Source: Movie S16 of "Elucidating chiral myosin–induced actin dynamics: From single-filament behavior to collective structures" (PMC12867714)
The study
The authors use purified proteins, without cells, to study how actin filaments move, singly and crowded, on glass coated with the motor domain of Chara corallina myosin XI, a fast plant myosin. "ACR" on the title card is their abbreviation for an actin structure studied in the paper.

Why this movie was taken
It tests methylcellulose, a crowding agent that promotes actin bundling by depletion and raises viscosity. Actin filaments (2.4 µM, chicken skeletal muscle) were loaded onto the myosin; unbound filaments were not washed out ("Hatori condition"). ATP solution with 0.5% methylcellulose was then added. White signal is fluorescently labelled actin, a small fraction mixed with unlabelled filaments; the exact dye here is not stated. One panel shows four different fields of the same chamber in succession: 22–222, 490–630, 644–818 and 840–1115 s after ATP and methylcellulose. Cuts between fields are not continuous motion. Playback 20×; scale bar 10 µm. The printed clock appears to be a recorder clock; its offset from ATP addition is not given.

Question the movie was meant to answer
How do actin filaments organise and move over time with methylcellulose, and does any organisation last?

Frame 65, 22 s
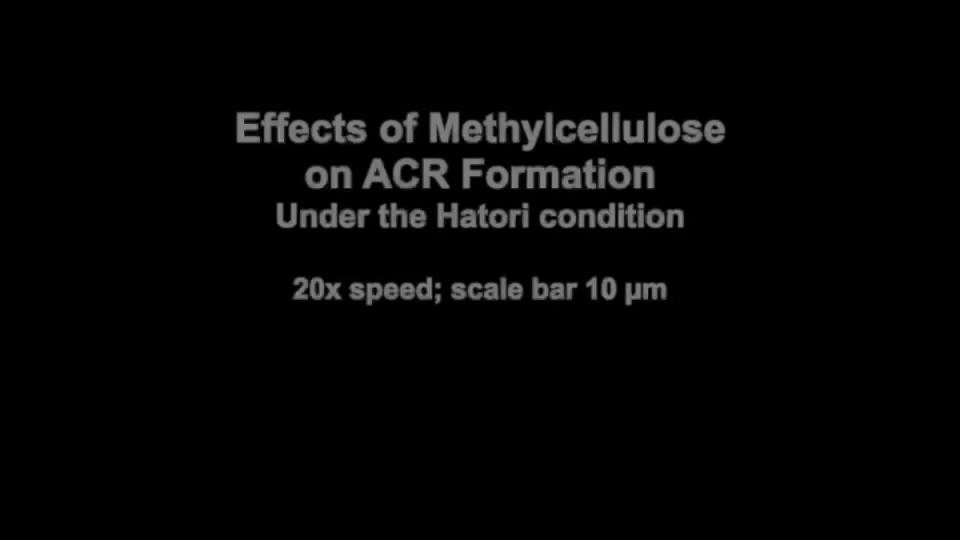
The system is a cell-free version of the machinery behind cytoplasmic streaming in *Chara*. In the living alga, myosin XI walks along fixed actin cables and drags organelles and cytoplasm with it. Here the geometry is inverted: myosin XI motor domains are held on glass, so each ATP-driven stroke pushes an actin filament along. Because these motors step toward the barbed end, a filament should glide with its pointed end leading.

At 2.4 µM actin, with unbound filaments left in the chamber, gliding filaments should collide often, and collisions can align them or deflect their paths. Methylcellulose adds two opposing influences. Depletion presses filaments toward one another and probably toward the motor-coated surface, favouring bundles, while higher viscosity hinders free filaments from diffusing away and adds drag. Depletion attraction is blind to polarity, so bundles could hold filaments pointing both ways, whose motors would pull against each other; sliding could sort them into polar streams. The experiment asks which order emerges, including the structure called ACR, and whether it persists.

The movie has not yet shown any actin: this frame is only the title card, so the filaments' starting arrangement and motion at 22 s cannot be judged. Only the sparse labelled filaments will be visible later, standing in for a denser unlabelled population.

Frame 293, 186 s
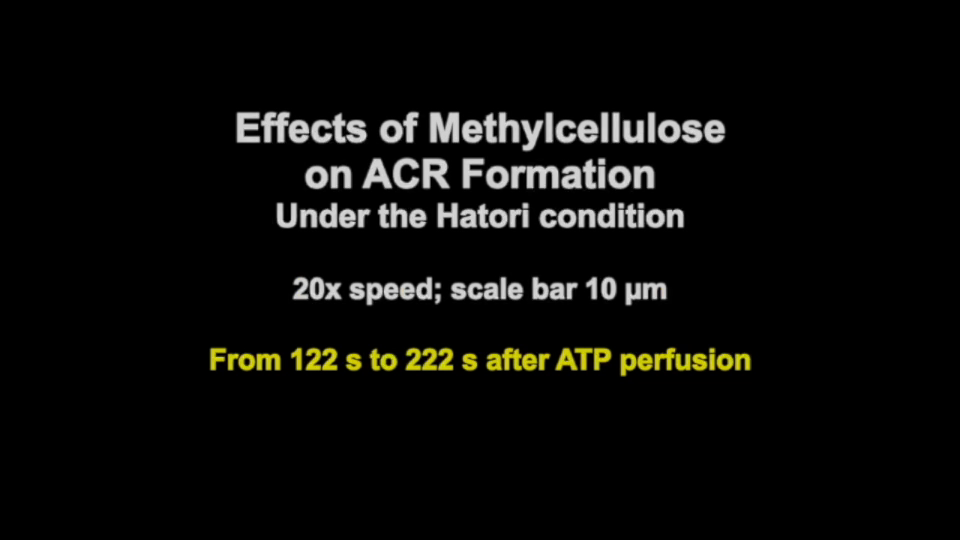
The actin is still out of view, so nothing can yet be said about whether the filaments glide, bundle or align. The card does change how the first field should be read. It places that field at 122 to 222 s after ATP perfusion, whereas the background gives 22 to 222 s, and the frames so far cannot settle which is right. My earlier note treated 22 s as a moment in the experiment, but the frame labels have been running through title cards and do not measure time since ATP.

If 122 s is correct, the first actin we see will not be a starting state. The full-length *Chara* motor is estimated to move actin at about 24 µm/s, but the motor domain alone, as used here, reaches only about 4.7 µm/s in other work (PMC8872768), probably because it lacks the lever-like neck. Even if methylcellulose halved that, filaments could have travelled a few hundred micrometres and collided many times by then. Any bundles or streams in that opening view may therefore already be products of motor activity and depletion, with their formation unseen.

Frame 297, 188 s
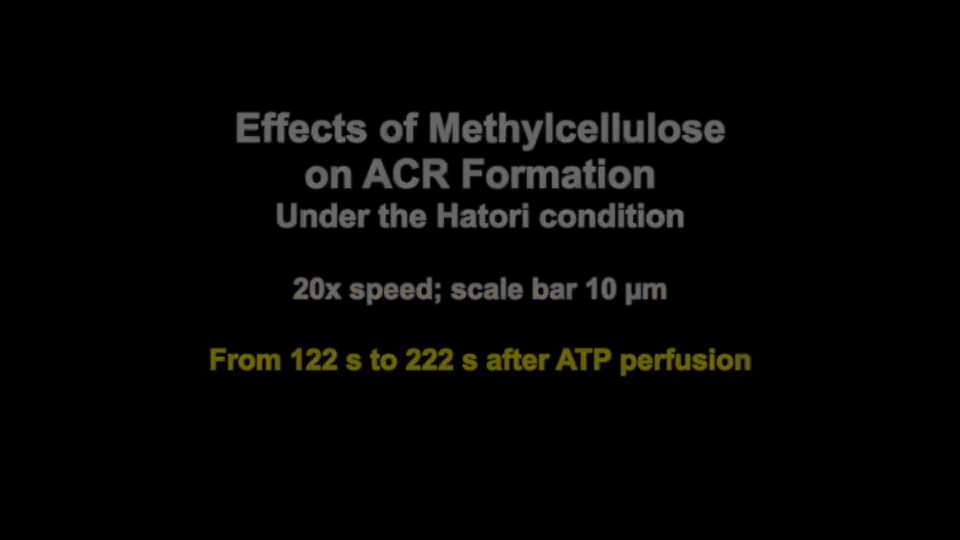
The actin and myosin did not visibly change, because neither has come into view: the title card is only fading out, and its dimming says nothing about fluorescence or motor activity. The filaments' arrangement, speed and polarity remain unknown, as does the true start time of the first field.

When actin does appear, the test is whether labelled filaments in a bundle all travel the same way. Shared direction would suggest that collisions or motor-driven sorting have produced a polar stream, whereas traffic both ways, or stalling, would fit depletion packing filaments without regard to polarity. A bundle holding its place while individual filaments move through it would also differ from one that glides as a whole, so a lasting shape alone will not show that the same filaments stay in it.

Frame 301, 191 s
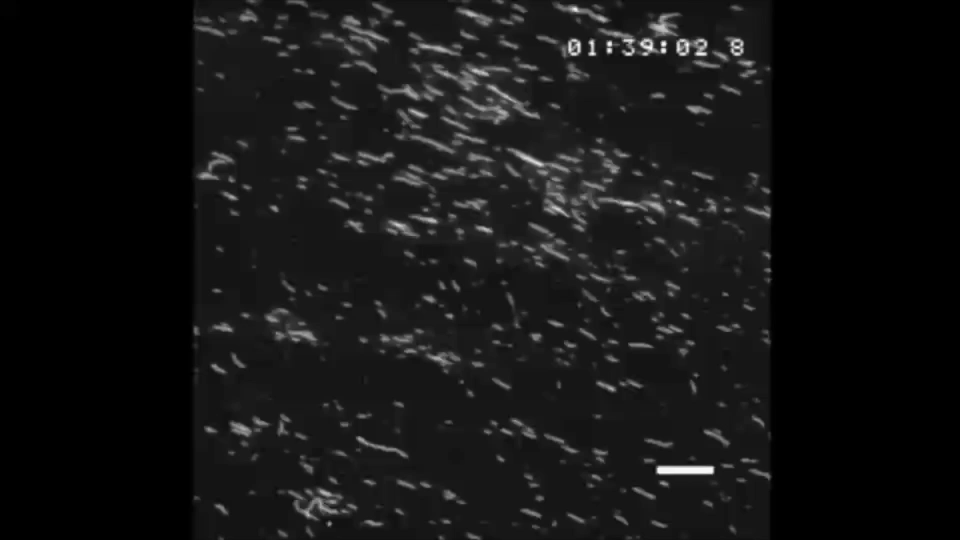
The actin filaments have already lined up over a long range: in this first view of them, most labelled filaments, roughly 1 to 8 µm long, lie near one shared axis across a field about 100 µm wide. Repeated collisions between gliding filaments, with methylcellulose holding them close to the motors, could produce this order. Perfusion flow could also have combed them parallel as the solution entered, and since we did not see the start, one still cannot separate the two.

The filaments are unevenly spread, crowded in an oblique swath and sparse beside it, which may be early streaming or patchy loading. Labelled filaments mostly remain separate, although unlabelled partners could hide bundles. A few curled, tangled clusters break the alignment, perhaps filaments caught on inactive motors or clumped by depletion.

A shared axis is not a shared direction: polarity and gliding await the next frames, and fast gliding could itself stretch filaments' images along their paths.

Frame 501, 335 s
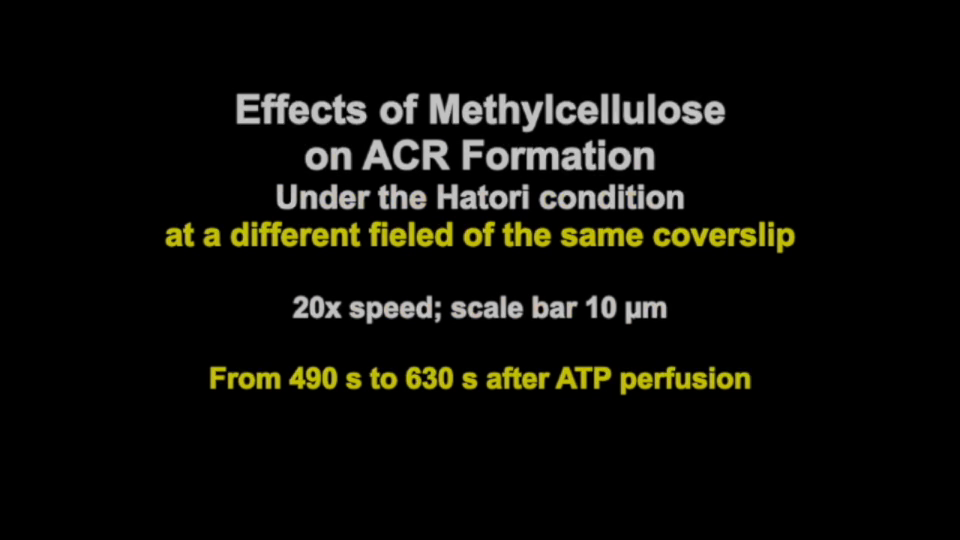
The actin filaments are gliding both ways along their shared axis, so this order is nematic: the filaments are aligned without agreeing on polarity. Over successive 2 s steps their movements fall into two opposite groups, both near 3.5 µm/s. One direction is the busier, but traffic runs the other way through most of the field too. Opposite motion at equal speed points to motors, because leftover perfusion flow would carry everything one way. The speed is not far below the 4.7 µm/s reported for this motor domain (PMC8872768), so methylcellulose probably brakes single filaments little.

The pattern is turning over rather than settling. Within 58 s on the recorder clock, the crowded swath breaks up, leaving dense patches while the ground between them empties. Alignment loosens, with the orientational order parameter falling from about 0.85 to 0.65, and the mean axis turns by roughly 10–15°. Typical labelled lengths fall from about 2.3 to 1.7 µm without a clear fall in their number, which fits breakage by motors, though bleaching could also contribute.

The tangled clusters did not keep their places, which weakens my suggestion that inactive motors pinned them. No lasting bundle is visible. The next field starts at 490 s elsewhere on the coverslip, so differences there could be spatial as well as temporal.

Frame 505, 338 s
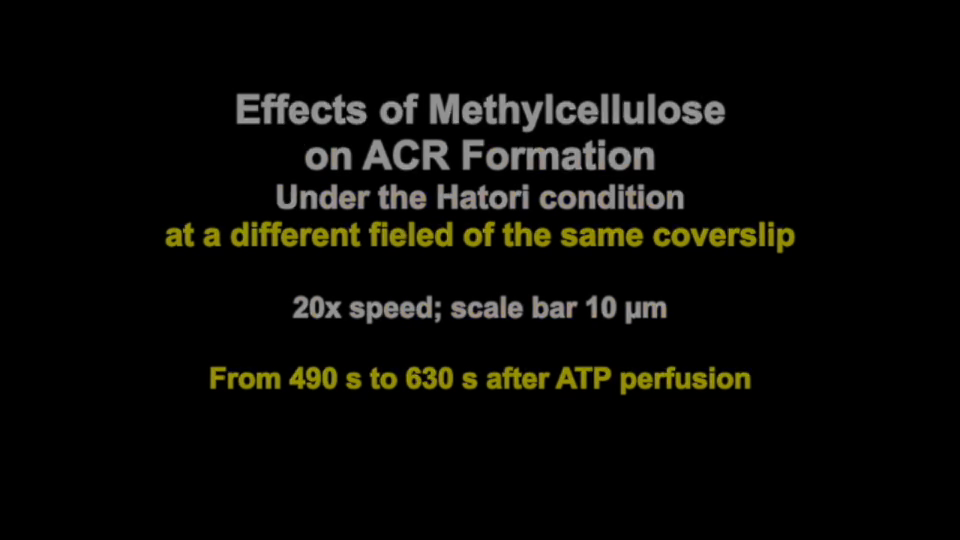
The actin shows no change here because none is in view: only the title card is fading, so this interval says nothing about gliding or bundling.

The unseen gap matters, though. By the cards' times, 268 s separate the end of the first field from the start of this one. Because the first clip ran only 58 s on its clock rather than the 100 s its card states, the real gap is probably nearer 310 s. Either way, there was ample time for motors to rebuild the actin pattern repeatedly if ATP lasts. The new field can also test why labelled filaments became shorter. This region has probably had little earlier illumination, so short filaments there would favour breakage over bleaching, whereas plentiful long ones would leave bleaching possible. Alignment along a similar axis would suggest order spanning the chamber, perhaps set by flow. A different axis would fit local, collision-driven order better, provided the camera orientation is unchanged. Since the first field's filaments moved both ways, the further test is whether any later stream moves one way only.

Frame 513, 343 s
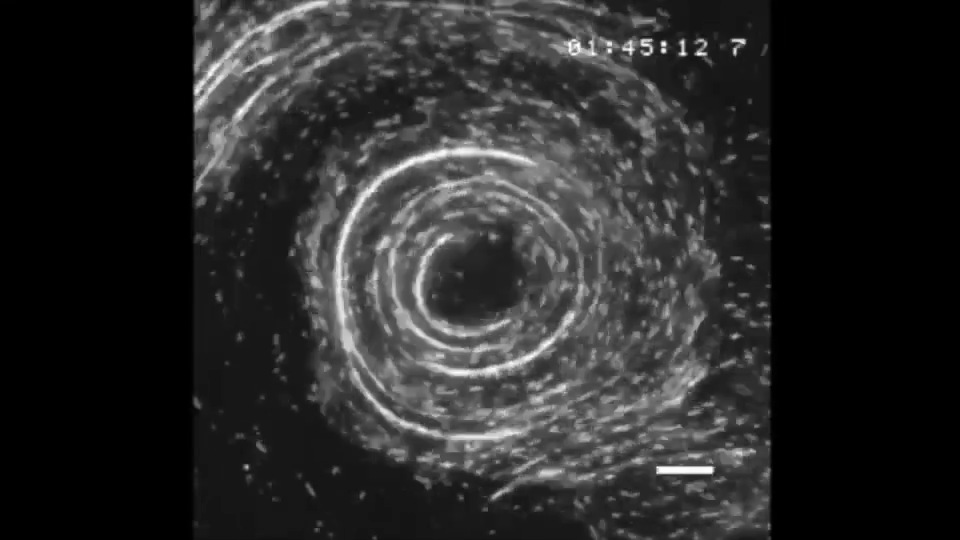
The actin in this new field is organised into a ring-shaped array about 70 µm across, probably the structure called ACR, and it is already circulating. Between two views 2 s apart on the recorder clock, the leading end of the brightest arc advances clockwise (as imaged) over the top by several micrometres, near 3 µm/s. Short filaments lie mostly along the circumference around a nearly empty core. Some arcs extend for tens of micrometres, far longer than any labelled filament nearby, so they are probably bundles of many overlapping filaments held together by methylcellulose depletion.

A single combing flow cannot explain alignment that turns full circle. More likely, motors drive filaments along curved paths and collisions align neighbours into a shared circuit. One-way circulation differs from the two-way traffic of the first field, so filaments here have probably been sorted by polarity. A sideways bias in the myosin stroke could supply the curvature.

Labelled filaments are plentiful yet short, which favours breakage over bleaching as the reason for the earlier shortening, although fields may differ. The ring's assembly was not seen, and its persistence is untested.

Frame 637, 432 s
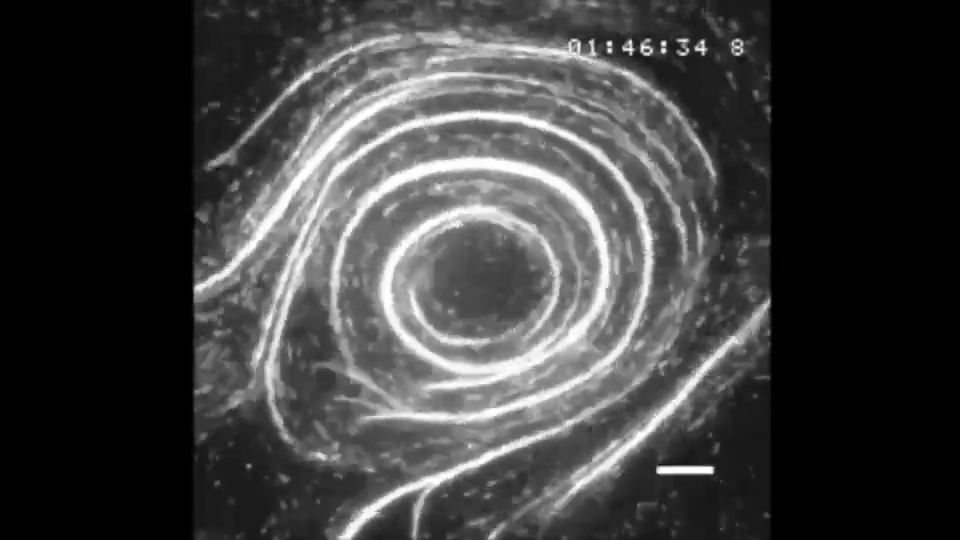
The ring lasts through this 82 s interval on the recorder clock, while its actin coarsens: thin arcs thicken into long cables, and fewer separate filaments remain between them. Depletion probably zips neighbouring filaments together as circulation brings them alongside.

An outer bundle enters with its tip leading and sweeps clockwise (as imaged) over the top, its end advancing roughly 3 µm/s if it is the same bundle throughout. Now both ends are visible, about 100 µm apart, so it glides as a whole and its filaments probably have mostly matching polarity. Short filaments along the circuit move clockwise at about 3.1 µm/s, so joining a cable costs little speed, and both are only modestly below the 4.7 µm/s reported for this motor domain (PMC8872768).

The circuit is open: cables merge in along its flank, while others now diverge or fray, making it more oval. A hooked bundle briefly occupied the core and then cleared, perhaps because stiff bundles cannot hold tight curves. So the pattern persists while its actin is exchanged. One ring cannot establish a chiral bias, although the same study's recording of isolated filaments on this motor, without methylcellulose, shows most curving clockwise.

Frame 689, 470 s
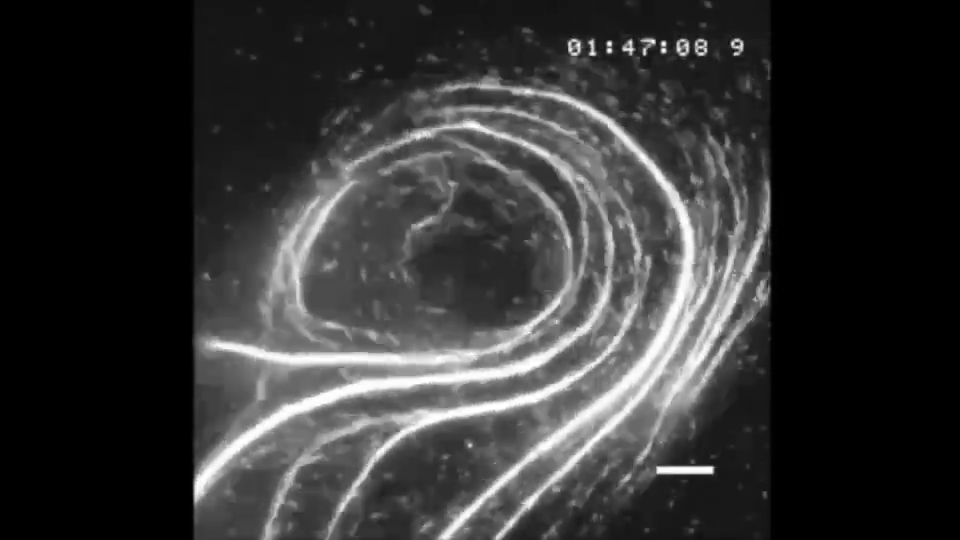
The ring is unwinding into an open U-turn stream. Over 34 s on the recorder clock, bundles still glide clockwise, their leading tips crossing the lower side at roughly 2 µm/s. At first some tips still turn up the left flank to close the circuit. Later, thick cables run straight out past that corner, and others leave side by side farther along. Meanwhile the cable feeding the left flank from outside draws its tail in and is not replaced, so the upper-left arcs thin and gap. Export now probably exceeds return.

Depletion may undermine the ring it helped build: thicker bundles should be stiffer, their tips less easily turned, and escaping cables could guide neighbours. Likewise, a bundle curls to about 10 µm across in the core, then opens and leaves, supporting the stiffness idea. A thin kinked strand remaining there may be buckling between unevenly pulling motors.

My earlier reading that the pattern persists despite exchange was too strong: motility continues, but this vortex is transient.

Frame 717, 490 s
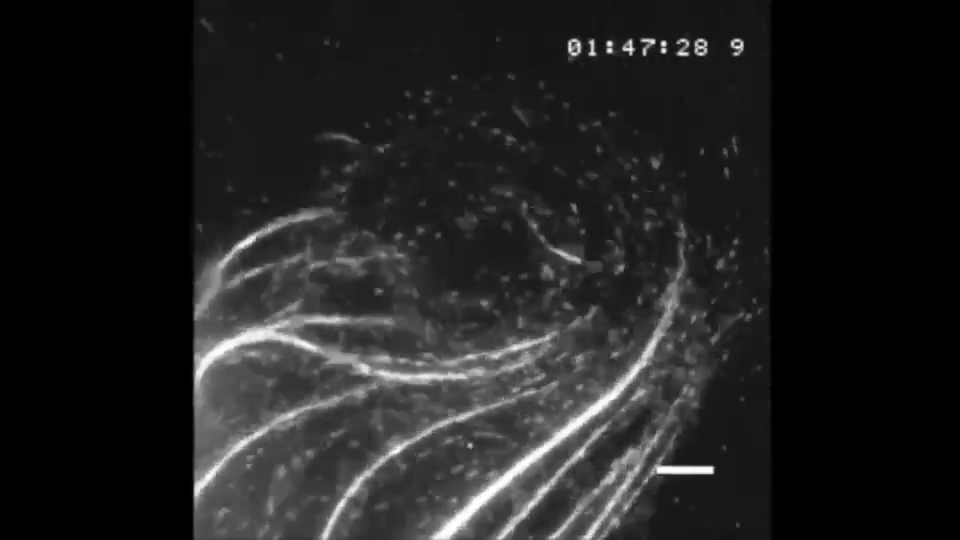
The vortex is emptying as its cables glide out and no comparable ones enter behind them, so the U-turn has been reduced largely to its exit leg. The outer bundle keeps its clockwise course while its tail passes over the top and down the right flank, covering roughly 60 µm in 20 s. That speed of about 3 µm/s matches the earlier tip estimate and argues against ATP exhaustion. The inner cables follow, but their trailing ends also taper and fray, so some may be shedding filaments.

On the former return flank, bundles buckle into hairpins and a loop about 6 µm across, then straighten toward the outside, apparently leaving rather than climbing back into the circuit. Short filaments remain along the old circular track without rebuilding it. Bundling has probably drawn much of the local actin into cables, and their export leaves too few filaments to realign by collision. This strengthens the reading that export outpaced return.

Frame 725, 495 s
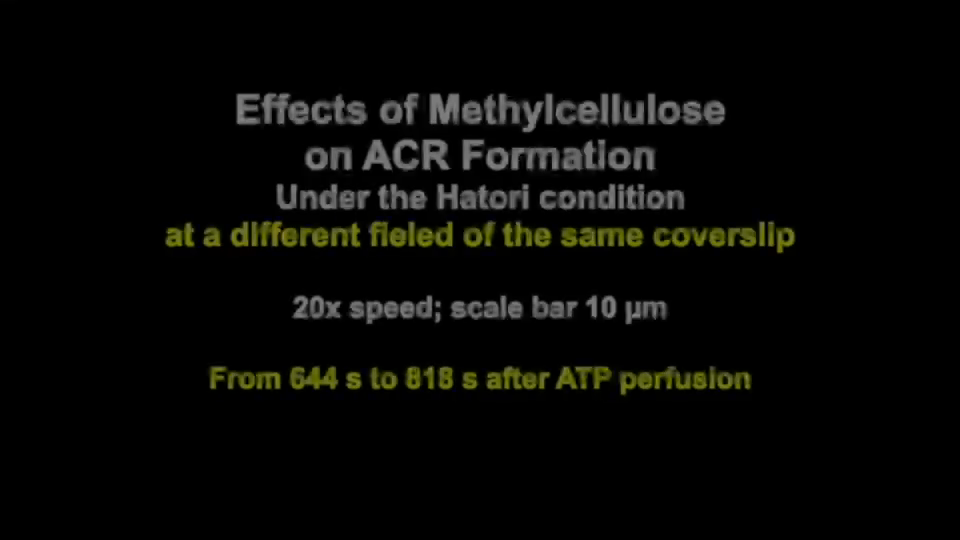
The actin did not visibly change, because the second field has been cut away and only the card for the third is showing. The vortex's fate is therefore unknown beyond its last view, when cables were still leaving.

By the cards' times, only 14 s separate the two fields. At about 3 µm/s, a cable would glide roughly 40 µm in that time, less than half the width of a field. Any large difference in the opening view should therefore mostly reflect place, not age.

A fresh ring there would suggest that vortices form and dissolve locally while motors and ATP still support motion. Thick, open streams alone would fit my guess that bundling eventually works against closed circuits, though one field could not prove it. Another ring's direction would also bear on chirality: clockwise travel would be compatible with a biased myosin stroke, whereas counterclockwise travel would favour chance collisions.

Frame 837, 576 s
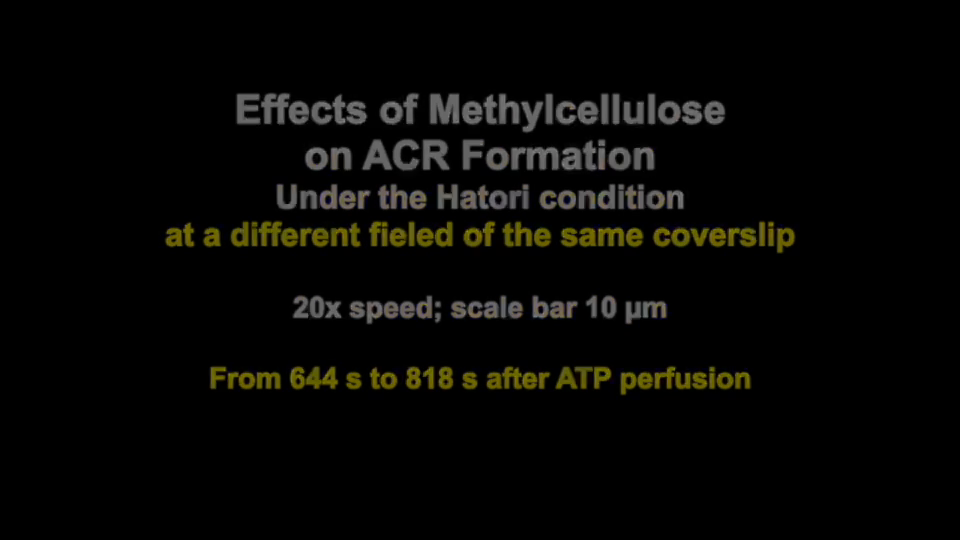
The actin did not visibly change, because this whole stretch is the title card for the third field. No filament, bundle or ring can be followed, and the 81 s of frame labels are not 81 s of motor activity.

One expectation in my last note needs tempering: a counterclockwise ring would rule out strict one-way circulation, but not a weak sideways bias in the myosin stroke, which collisions could override. Only a count over many rings could separate that from chance.

When the third field opens, the more direct test is the balance between return and export. If cables turn back and rejoin their own tails, a circuit can keep its actin despite bundling. If they glide straight out without replacement, as in the second field, that would support the idea that methylcellulose promotes bundles too stiff or too persistent in direction to sustain a ring.

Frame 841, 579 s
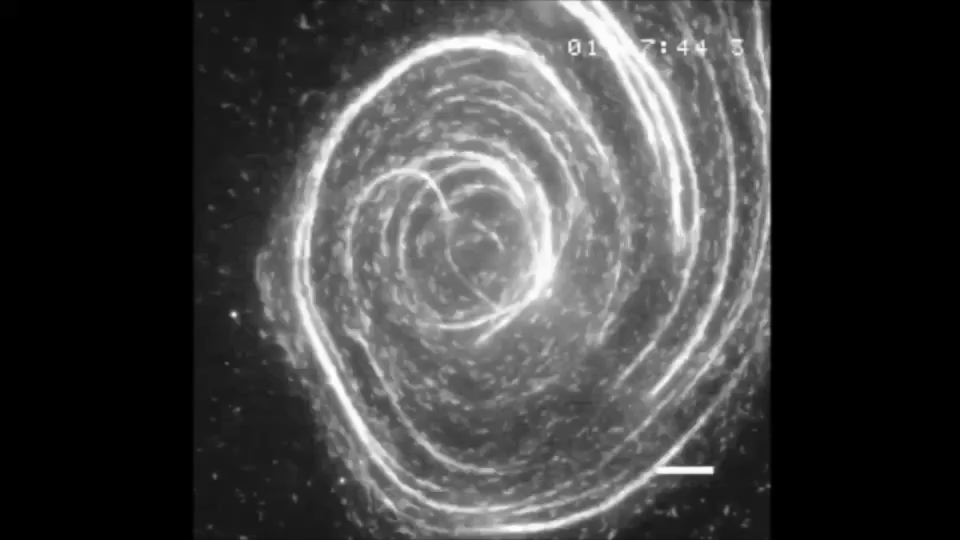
Elsewhere on the coverslip, actin is organised into a larger, multilayered vortex, about 85–90 µm across, with nested cables around a bright inner ring some 28 µm wide. Since the cards put only 14 s between the fields, this array was probably already well developed while the second field emptied. That favours local vortices at different stages over one coverslip-wide decline.

Between the cables, short filaments lie mostly along the curve, so cables and loose filaments share the circuit. Actin is sparse outside its left edge, suggesting that collisions and depletion retain or gather filaments within it. The circuit is not sealed: on the upper right, thick cables extend beyond the view, their blunt ends alongside the ring. They could be entering or leaving; this still shows neither direction nor chirality.

Thick bundles here follow an arc of roughly 14 µm radius, so my stiffness argument was too strong: bundling alone need not open a vortex. Thin strands crossing the core may be buckled or deflected. Whether return balances export remains to be seen.

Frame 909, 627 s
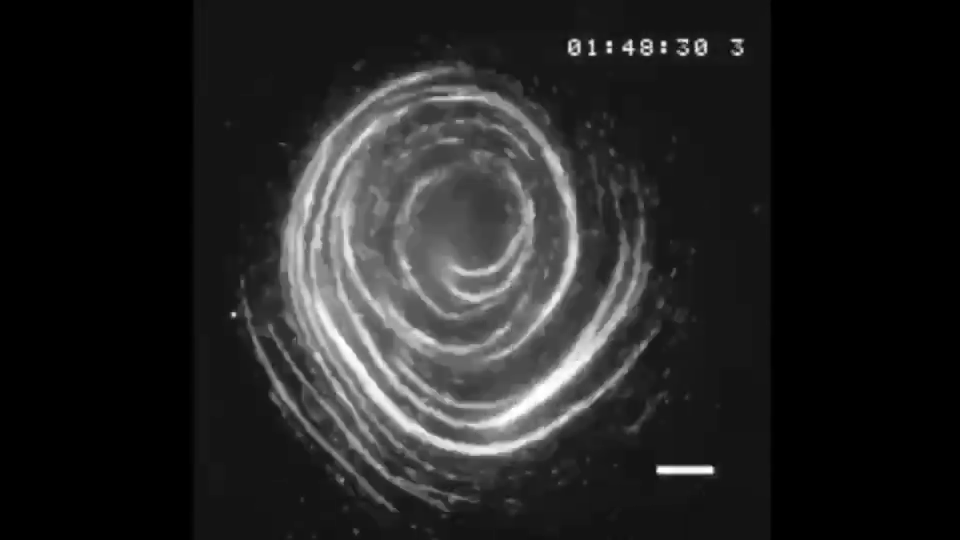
The vortex is taking in actin cables and winding them up. The thick cables at its upper right were entering: their leading tips travel clockwise (as imaged) down the flank at roughly 2 µm/s, then turn with the circuit. Cables returning over the top pass inside the incoming stream, so the spiral closes instead of unwinding as in the second field. As the incoming tails pass, the array becomes more compact and its layers crowd along the left flank.

A bright inner bundle makes about one full turn in 40 s, also near 2 µm/s, so thick bundles can circulate while holding this curve. The strands crossing the core were cleared early, perhaps swept into the surrounding ring by collisions.

Retention is incomplete: thin cables now diverge at lower left and may escape. With the incoming stream spent, the vortex must live on recirculated actin. A second clockwise ring fits a stroke bias but is too few to show one, and the late, field-wide dimming need not mean filament loss.

